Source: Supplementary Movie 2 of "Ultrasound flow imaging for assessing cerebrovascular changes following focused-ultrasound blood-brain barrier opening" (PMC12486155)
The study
The authors use ultrasound imaging of circulating microbubbles in anaesthetised wild-type C57BL/6 mice to examine brain vessels before and after microbubble-mediated focused ultrasound (FUS), a treatment that opens the blood-brain barrier.

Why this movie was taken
It is part of the transcranial experiments (skin and skull intact), and shows individual microbubbles in one mouse from the 250 kPa group. FUS (1.5 MHz, 10 ms pulses at 2 Hz for 2 min) was aimed at the left hippocampus and thalamus. Left panel, pre-FUS; right panel, post-FUS, same vessel; the two recordings were made minutes apart and show different bubbles. White: microbubbles injected intravenously. Orange-red: vessel map, a background for the bubbles. Horizontal grey dashed lines are guides for judging distance travelled. Imaging ran at an effective 1 kHz; the printed clock runs from 0 to 109 ms over 110 frames (about 1 ms per frame). Scale bar 100 µm. The text does not name the vessel or state its exact position.

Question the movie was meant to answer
How does microbubble movement through the same vessel compare before and after FUS over the same time?

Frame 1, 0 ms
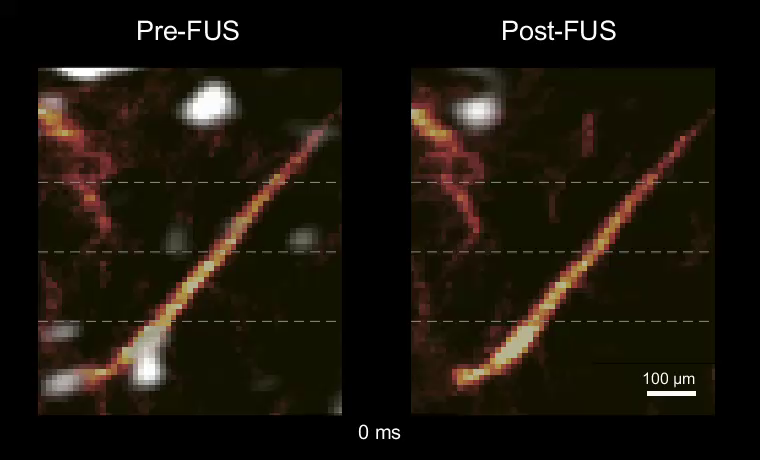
The system is a segment of the mouse brain's circulation: a nearly straight vessel at least 700 µm long, hooked at its lower end, with a shorter vessel beside it. Blood pressure drives plasma and red cells through such vessels, and smooth muscle or pericytes set their calibre and so the flow. Endothelial cells joined by tight junctions form the blood-brain barrier. Microbubbles, micrometre-sized and confined to the lumen, travel with the blood much as red cells do, so their displacement reports flow speed; each looks far larger than it is because ultrasound blurs it. During FUS, oscillating bubbles push and pull on the endothelium, which opens the barrier. Work in living brain has reported vasospasm and then vasoconstriction lasting 5 to 15 min after such exposure [reviewed in PMC12680594], and the movie tests whether transit changes here.

Before FUS, several bubbles occupy the field, including a bright one beside or within the long vessel's lower end. After FUS, the same vessel still maps as a continuous path, arguing against lasting blockage, and one clear bubble sits near the shorter vessel. Fewer bubbles are present, but circulating dose or chance could explain that. One instant shows neither speed nor direction, so artery or vein remains undecided.

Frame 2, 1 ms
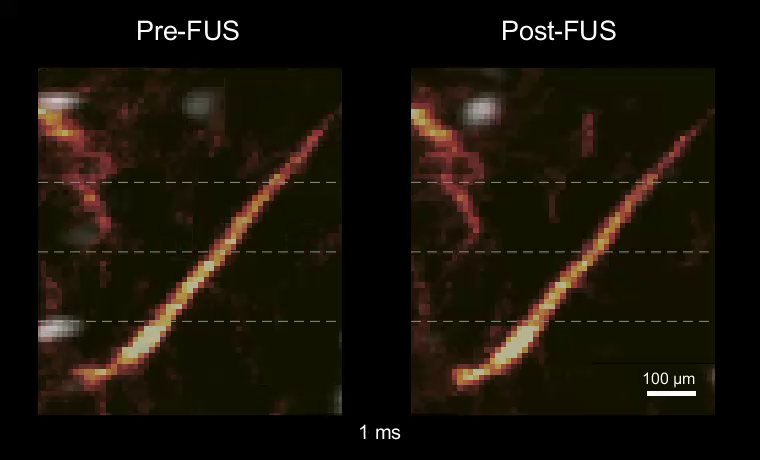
Blood should move only a little in this millisecond: at 10 to 20 mm/s, a plausible speed for small brain arterioles, a bubble would advance just 10 to 20 µm, far less than its blurred width. Before FUS, however, the bright bubble signal beside the long vessel's lower end vanishes and the large one near the top fades sharply, while the signals at the left edge change in brightness. Carrying a bubble its own width in 1 ms would need roughly 100 mm/s, so these changes probably reflect unstable detection, such as filtering at the start of the recording, or bubbles lying partly out of plane, rather than transit or bursting.

After FUS, the bubble near the shorter vessel persists almost in place, consistent with so brief an interval and no evidence of stalled flow. The pale patch in the long vessel's lower stretch appears alike in both panels, so it belongs to the vessel map. Neither panel yet shows a clear bubble to track in the long vessel, so its flow direction and speed remain unknown.

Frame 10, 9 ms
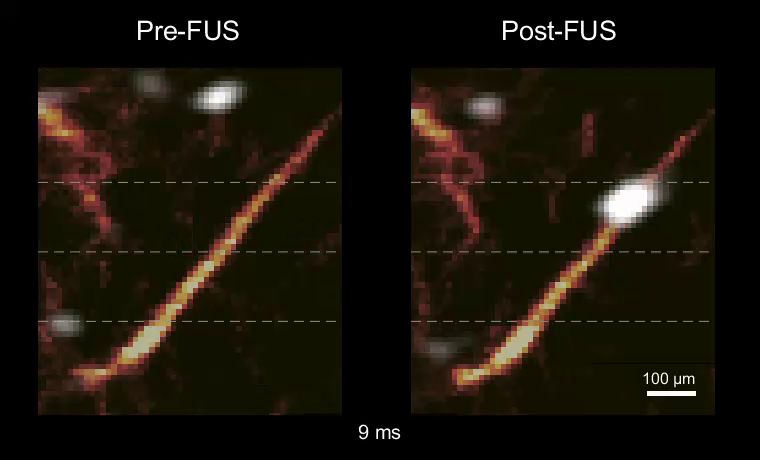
After FUS, blood is reaching and probably moving through the long vessel. A microbubble becomes detectable in its upper third around 2 ms, then brightens strongly and shifts toward the hooked end. Its centre advances about 40 to 45 µm in 7 ms, near 6 mm/s. That is plausible for a penetrating arteriole or venule, where rat measurements run from 1 to 10 mm/s [PMC8454982], but the distance is less than the blurred width, so direction and speed are provisional. The brightening probably reflects the bubble moving more fully into the imaged slice or unresolved neighbours adding their echoes, since the bubble itself need not have grown.

Before FUS, no distinct bubble enters the long vessel, which may simply reflect sparse bubbles rather than absent flow. The bubble near the top brightens again and drifts about 40 µm in 8 ms, so its earlier fading was not bursting. The post-FUS bubble near the shorter vessel barely moves, probably in slower flow or moving partly across the imaging plane. No before-and-after comparison is possible yet.

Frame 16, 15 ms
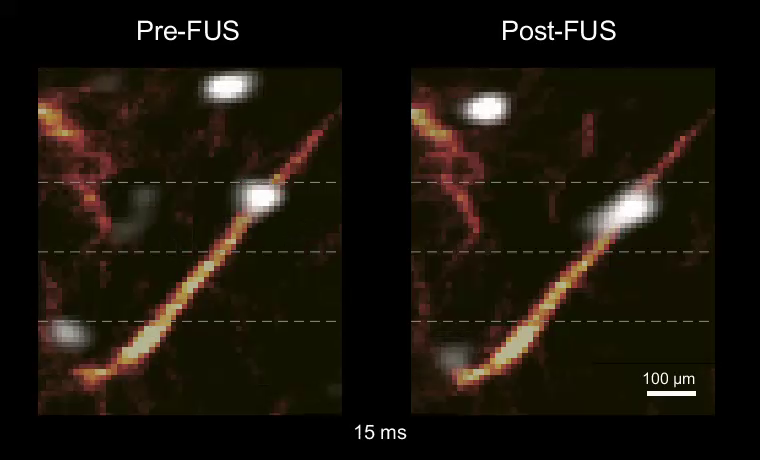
Blood in the long vessel is now carrying a bubble in the pre-FUS recording too: one becomes detectable in the upper third at about 13 ms and is bright by 15 ms, close to where the post-FUS bubble lit up. That shared location suggests the vessel enters the sensitive part of the imaged slice there. The signal has only brightened in place, so its speed is still unknown.

After FUS, the bubble keeps moving hookward: its centre advances about 20 µm in 6 ms, roughly 3 to 4 mm/s, somewhat slower than before. That difference is small beside the echo's width and may come from changing echoes rather than flow. By 15 ms its signal dims slightly and stretches along the vessel toward the hooked end, as a bubble moving that way or overlapping echoes would produce. Slowing by FUS cannot be inferred without a pre-FUS track.

Elsewhere before FUS, the bubble near the top keeps drifting at about 5 mm/s, evidence of flow in a neighbouring vessel.

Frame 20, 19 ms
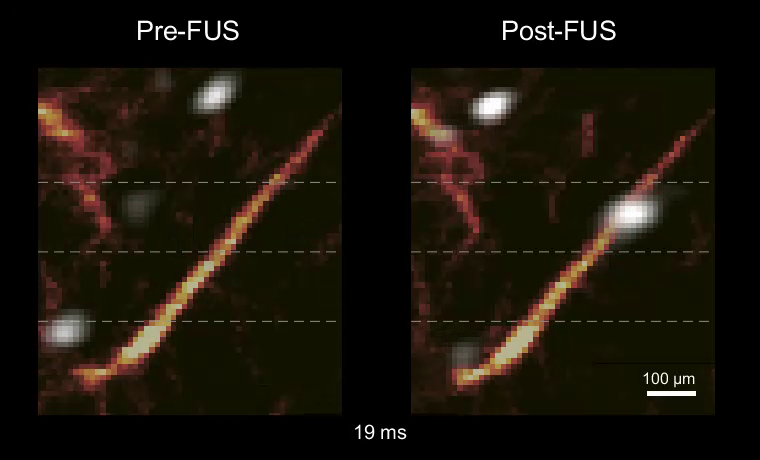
Before FUS, the long vessel's bubble fades over about 3 ms without clear travel toward either end, and is undetectable by 18 ms. Probably it leaves the sensitive slice, or unresolved bubbles' echoes cancel; gradual loss makes sudden bursting less likely. A faint spot farther toward the hook at 18 ms is gone by 19 ms. Linking it to this bubble would require roughly 170 mm/s, implausibly fast for such a vessel, so it is probably another bubble, and blood speed here remains unmeasured.

After FUS, the corresponding bubble dims, then becomes bright and compact again at almost the same place, so changing echo overlap alters its shape without carrying it far. Its near-stationary signal could reflect slow transit, movement across the plane or a bubble pausing at the wall, but does not establish a FUS effect.

Elsewhere, the pre-FUS signal near the top reverses, ending about 30 µm back toward where it came from. Backward flow is unlikely on this timescale; a following bubble or changing overlap probably took over the echo, so its earlier drift is weaker evidence of speed there. The post-FUS bubble near the shorter vessel shifts about 15 µm away from it.

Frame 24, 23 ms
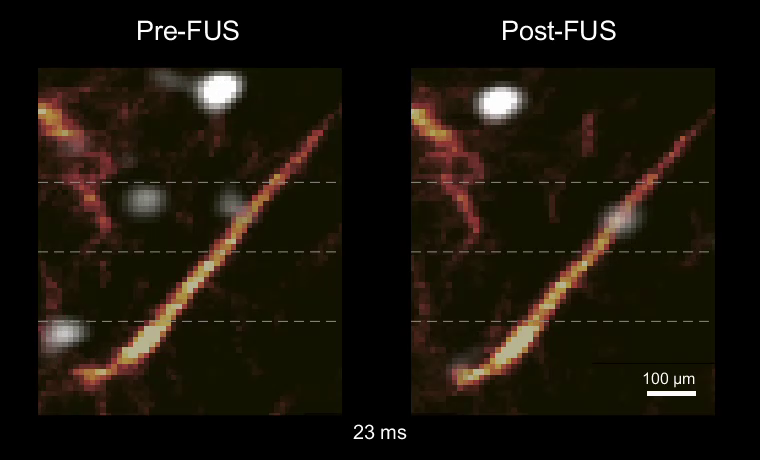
After FUS, blood in the long vessel is probably still carrying its bubble slowly toward the hooked end. The bubble's centre shifts about 20 to 25 µm in 4 ms, averaging 5 to 6 mm/s, and moves forward in every frame while its signal draws onto the vessel's line. This weakens the idea of a bubble fixed at the wall. The echo fades steadily as it goes, which fits drift out of the imaged slice or partial cancellation by overlapping echoes.

Before FUS, a faint bubble becomes detectable at 22 ms beside the long vessel's upper part and lies nearer it at 23 ms. It is about 45 µm hookward of the echo lost at 18 ms, so it could be the same bubble carried on unseen at 7 to 8 mm/s. It could also lie in a small neighbour, so two faint sightings give no firm speed.

Bubbles near the top in both recordings shift at roughly 3 to 4 mm/s, so neighbouring flow probably persists after FUS, though these vessels may differ.

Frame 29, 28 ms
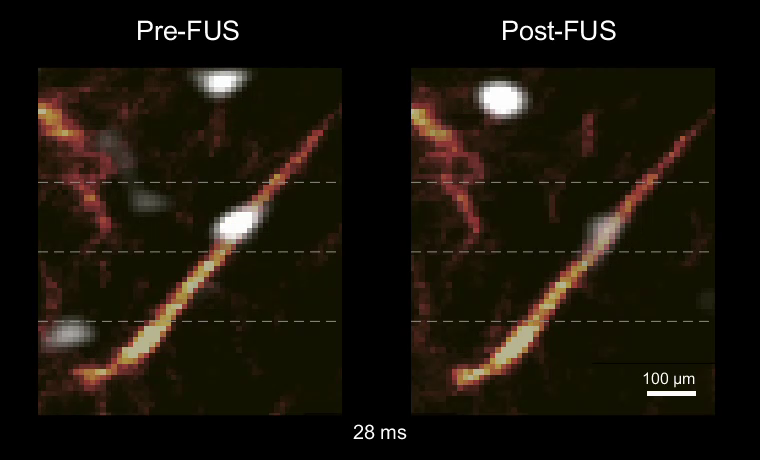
Blood in the long vessel now appears to carry bubbles toward the hooked end in both recordings. Before FUS, a bubble is clearly on the vessel's line from 25 ms, and its centre advances about 20 µm by 28 ms, roughly 6 mm/s. It is probably the faint bubble seen alongside: its position along the vessel is unchanged as the echo settles 25 to 30 µm sideways, more like changing overlap than a new arrival. A second, faint echo lies about 160 µm ahead on the vessel's flank from 25 to 27 ms. It is some 45 µm beyond the spot seen at 18 ms, so it may be another bubble carried at a similar speed.

After FUS, the tracked bubble advances about 45 µm in 5 ms, near 9 mm/s, and its signal elongates along the vessel. These local speeds give no sign of slowing, but both tracks are short and halting, with echo strength still fluctuating, probably as unresolved echoes overlap.

In neighbouring vessels, the pre-FUS bubble near the top is carried partly out of view, while its post-FUS counterpart drifts more slowly, though perhaps in a different vessel.

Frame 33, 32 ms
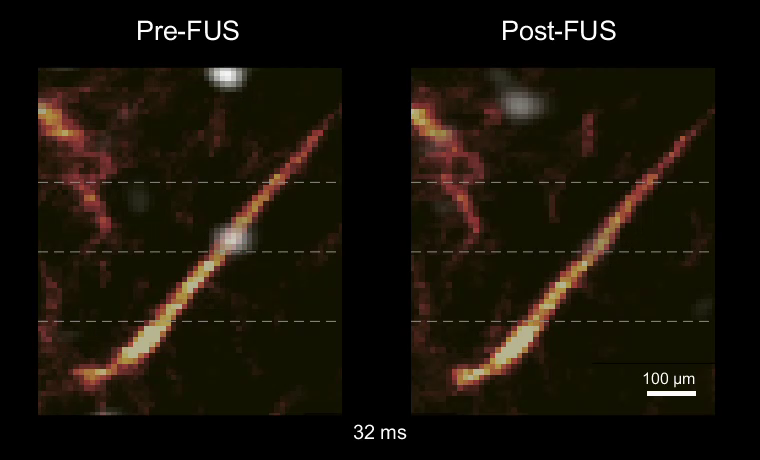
Blood in the long vessel probably keeps moving toward the hooked end in both recordings, at similar rates. Before FUS, the bubble's echo nearly disappears at 30 ms, then recovers about 30 µm farther along by 32 ms, averaging near 7 mm/s. It returns slightly off the vessel's line, so a second bubble could be contributing. A burst bubble would not recover, so fluctuating or overlapping echoes explain this better. After FUS, the bubble's faint signal advances roughly 25 µm, about 6 mm/s, and is almost lost by 32 ms. Fading while still advancing argues against arrest, and fits exit from the sensitive slice or the same kind of echo cancellation. The comparison still gives no sign of marked slowing.

After FUS, the bubble near the top dims abruptly at 30 ms as a signal strengthens on the shorter vessel. That second signal stays in place and is gone by 32 ms, too brief to show flow. Before FUS, the left-edge bubble fades out by 31 ms.

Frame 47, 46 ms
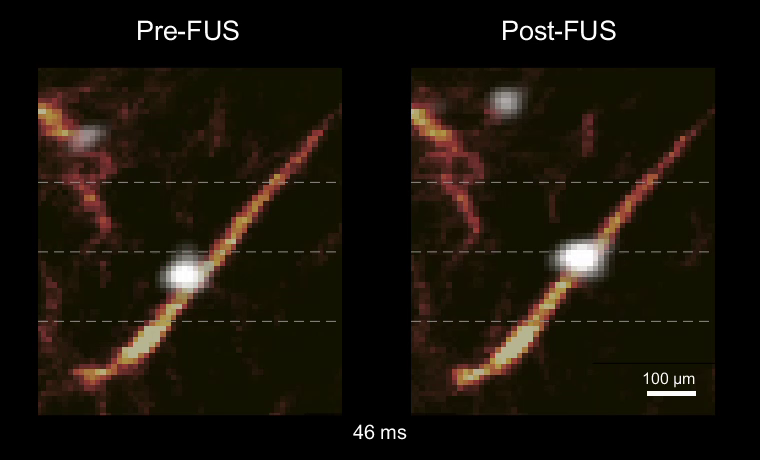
Blood in the long vessel still carries bubbles toward the hooked end, but the two recordings now begin to diverge. Before FUS, the bubble signal ends about 120 to 125 µm farther along after 14 ms, near 9 mm/s; after FUS it ends only about 45 to 60 µm on, near 3 to 5 mm/s. Taken from 25 ms, when both bubbles are on the vessel, the averages are about 8 and 4 to 5 mm/s. That gap could reflect FUS-induced constriction and slower perfusion. The pre-FUS echo does nearly vanish at 37 and 44 ms, and at 41 ms a fainter tail leads toward the hook, so another bubble may contribute. Yet after each loss it returns only slightly farther along, where a steadily moving bubble should be, so one flickering bubble is the simpler reading.

After FUS, the signal recovers by 37 ms near where it faded, which fits the same bubble reappearing, unless a follower replaced it. It advances slowly until 44 ms, then faster.

Before FUS, the bubble near the top leaves by 37 ms and another appears on the shorter vessel around 45 ms.

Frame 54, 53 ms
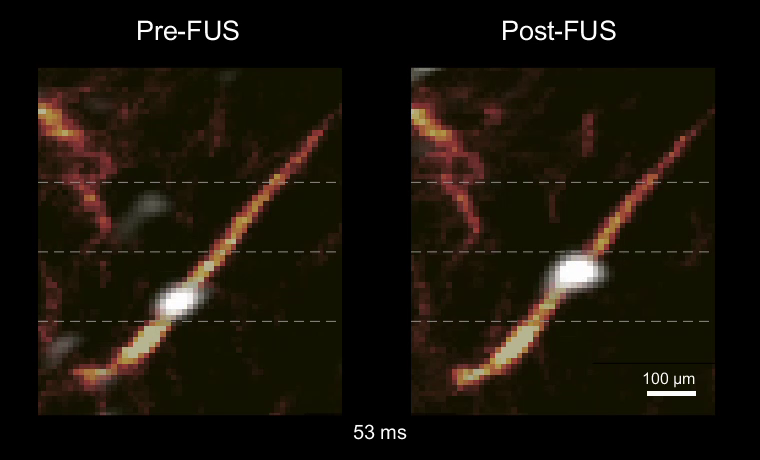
Blood in the long vessel keeps carrying bubbles toward the hooked end, and over this interval the post-FUS bubble covers about half the pre-FUS distance. Before FUS, the signal ends roughly 50 µm farther along, averaging near 7 mm/s; after FUS it gains about 25 to 30 µm, near 4 mm/s. The pre-FUS signal is now ahead although its first clear sighting came 11 ms later. This repeated gap fits raised resistance from constriction after FUS, but a bubble nearer the wall would also travel slower.

Neither path is smooth. Before FUS, the echo stretches, nearly vanishes by 50 ms and returns bright at 53 ms; its last 2 ms would imply about 30 mm/s, so a second bubble or changing overlap probably contributes. After FUS, nearly all the advance comes by 50 ms, then the bubble hardly moves while its echo changes shape.

After FUS, a faint signal also sits at the hook from 47 to 52 ms, probably another bubble there, but it shows no measurable travel.

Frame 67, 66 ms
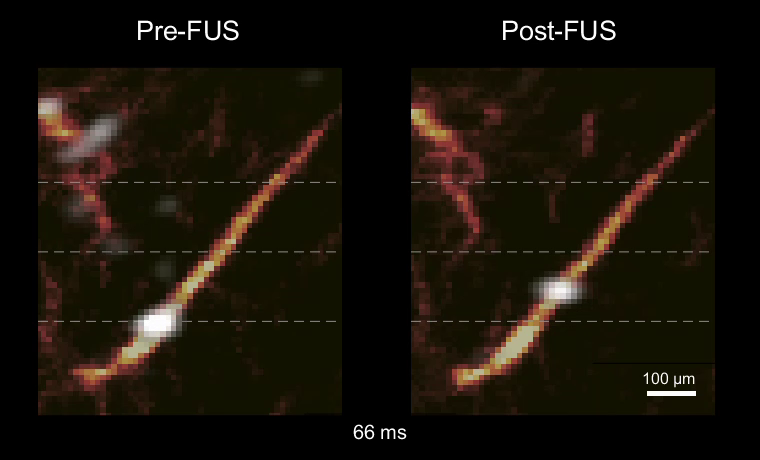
Blood in the long vessel keeps carrying bubbles toward the hooked end, and over this interval the two endpoint speeds come closer. In 13 ms the pre-FUS signal ends about 60 to 65 µm farther along, near 5 mm/s, and the post-FUS one about 50 µm, near 4 mm/s. Such endpoints depend on when each echo flickers. Over the longer run from 25 to 66 ms the averages are nearer 7 and 4 mm/s, and the pre-FUS bubble stays about 85 µm ahead. Slower post-FUS transit therefore persists, still with constriction only one possible cause.

Before FUS, the bubble echo swells greatly by 57 ms, is absent at 60 and 62 ms, and returns by 64 ms about 35 to 40 µm ahead. The flare and loss probably reflect overlapping echoes reinforcing and then cancelling. The same bubble would cover that gap at about 5 mm/s, so a replacement is possible but not needed.

After FUS, much of the advance comes between 55 and 60 ms. The bubble then creeps only about 5 to 10 µm by 66 ms while its echo shrinks, perhaps pausing near the wall or moving across the plane.

Before FUS, bubbles also appear around the shorter vessel from 62 ms.

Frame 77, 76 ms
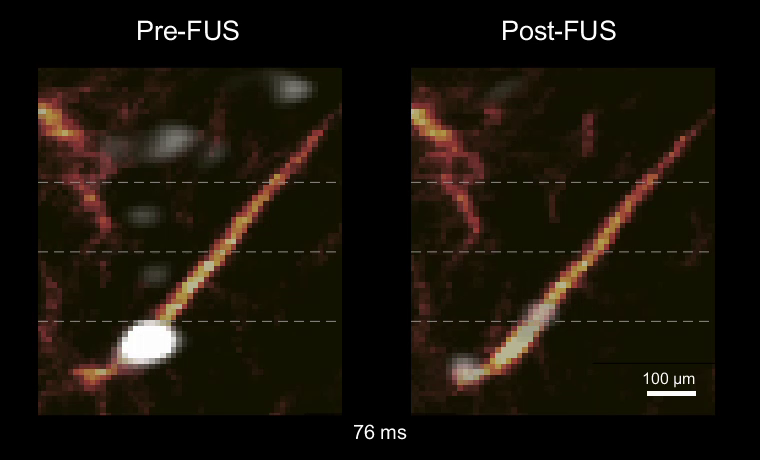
Blood in the long vessel carries bubbles toward the hook in both recordings. Before FUS, the signal advances about 65 to 75 µm from 66 to 71 ms, near 13 to 15 mm/s, fades out by 74 ms, returns at 75 ms about 50 µm upstream and is very bright at 76 ms, about 30 µm upstream of its 71 ms position. Reversed flow is unlikely. The dim echo ran ahead of the bubble's earlier steady advance and the bright one falls behind it, by about 35 µm or less at 71 and 76 ms, less than half the echo's width. Changing overlap could therefore move the echo both ways; a following bubble is also possible. Neither the surge nor the step back is a dependable speed.

A new, faint bubble also enters the long vessel's upper third before FUS from 70 to 73 ms, seen too briefly for a reliable speed but showing that fresh bubbles keep arriving.

After FUS, the bubble advances nearly every few milliseconds, about 60 µm in 10 ms, or 6 mm/s, which argues against lasting wall arrest. It fades from 74 ms, and a separate bubble appears at the hook. This local rate is faster than its longer average, so a few milliseconds cannot settle constriction.

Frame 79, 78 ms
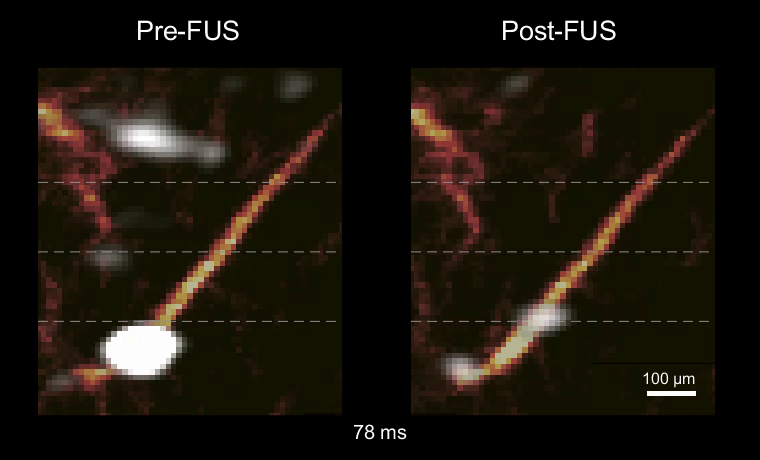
Blood before FUS probably still carries bubbles toward the hook, but this interval gives no dependable speed. The bright signal's centre shifts about 20 µm in 2 ms, nominally 10 mm/s, yet its leading side spreads about 35 µm while its trailing side stays almost in place. That pattern fits several unresolved bubbles reinforcing one another, or a bubble moving more fully into the imaged slice, better than one bubble travelling. A faint signal also appears just beyond the hook at 78 ms, too briefly to link to it.

After FUS, the long vessel's bubble brightens and becomes compact again, so its fading from 74 ms was not lasting exit unless a follower replaced it. It makes no clear advance, shifting only slightly across the vessel's line, while the hook bubble barely moves. Two milliseconds at the earlier 6 mm/s would give only about 12 µm, within the uncertainty of these changing echoes, so this pause neither shows arrest nor strengthens the case for constriction.

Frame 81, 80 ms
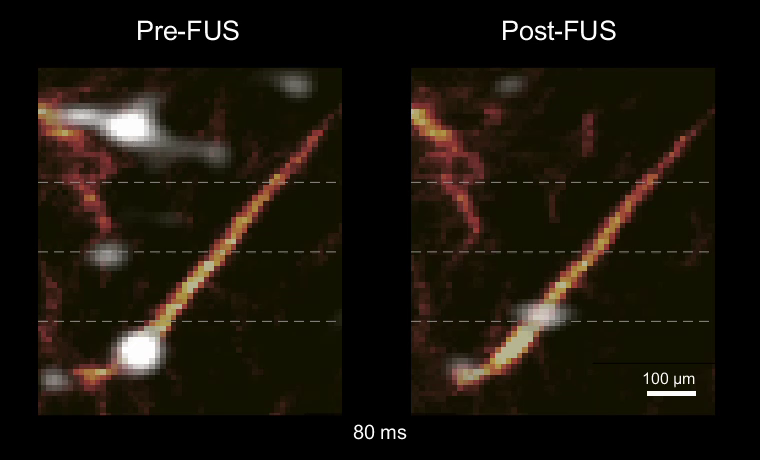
Blood in the long vessel gives no measurable transit over these 2 ms, and the pre-FUS signal behaves more like changing echoes than cargo on the move. Its bright patch shrinks from both sides, from about 170 to 95 µm, while its centre shifts only about 5 to 7 µm. The leading spread seen at 78 ms has thus reversed, supporting brief reinforcement among unresolved bubbles; a bubble leaving the imaged slice is also possible. The bubble beyond the hook persists, brightens and drifts about 10 µm farther away, so flow probably continues there.

After FUS, the long vessel's bubble shifts slightly forward at 79 ms and back by 80 ms, within its flicker, while the hook bubble dims in place. Neither shows arrest or constriction.

Before FUS, echoes near the shorter vessel's upper end form a chain about 300 µm long, probably several bubbles in a neighbouring vessel. Its peak dims, then reappears nearly 40 µm closer to that vessel, more likely a handover between bubbles than travel at 19 mm/s.

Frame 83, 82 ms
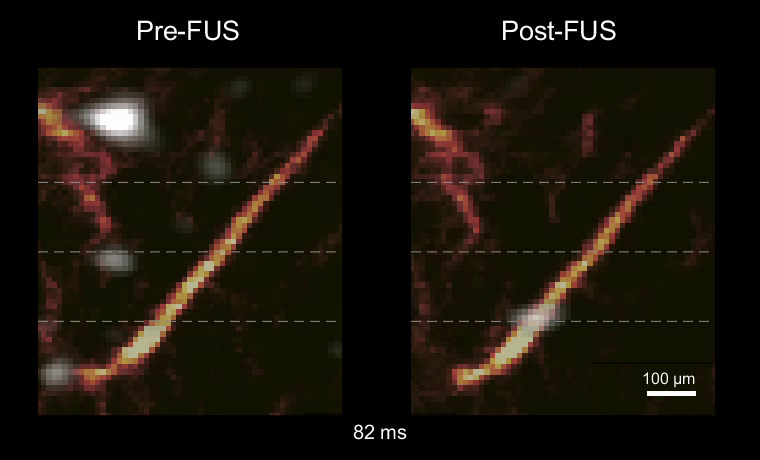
Blood before FUS loses its trackable bubble in the long vessel. The bright echo above the hook is gone by 81 ms and still absent at 82 ms. Transit cannot explain this, since clearing its roughly 95 µm width in 1 ms would need nearly 100 mm/s. Cancelling echoes, a bubble leaving the imaged slice or a burst are possible. Earlier losses reversed, so cancellation is plausible, but only its return could support that. The bubble beyond the hook dims and recovers about 15 µm away, so it is not the lost one.

After FUS, the long vessel's bubble creeps about 10 to 15 µm toward the hook while dimming and stretching. That is near 6 mm/s, consistent with its earlier rate and against arrest at the wall. The hook bubble fades out. Without a pre-FUS track, constriction gains no support.

Before FUS, neighbouring vessels still flow: the chain's far-end bubble separates and moves about 25 µm, and the one below the shorter vessel about 16 µm.

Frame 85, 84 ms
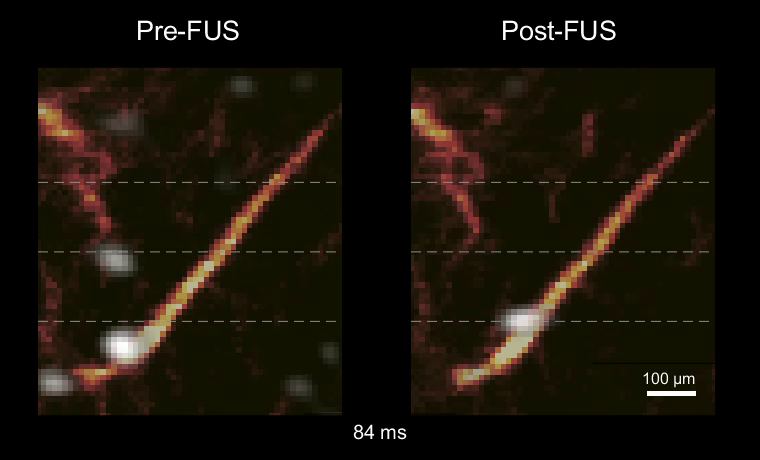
Blood in the long vessel before FUS again carries a detectable bubble. An echo reappears beside the vessel just above the hook at 83 ms and is bright and compact by 84 ms, shifting only about 8 µm. Its return makes bursting at 81 ms less likely and favours cancelling echoes, though a second bubble could have replaced the first. The bubble below the shorter vessel dims and recovers almost in place over the same 2 ms, showing that brightness can vary without bubble loss. The bubble beyond the hook drifts roughly 20 µm away, so flow there continues.

After FUS, the bubble brightens in place at 83 ms, then its echo shifts about 30 µm toward the hook and partly sideways off the vessel's line. One millisecond of travel at 6 mm/s would give only 6 µm, so changing overlap probably adds to real advance. The pre-FUS signal now lies about 75 µm farther toward the hook, but without a confirmed single bubble this does not establish slower flow or constriction.

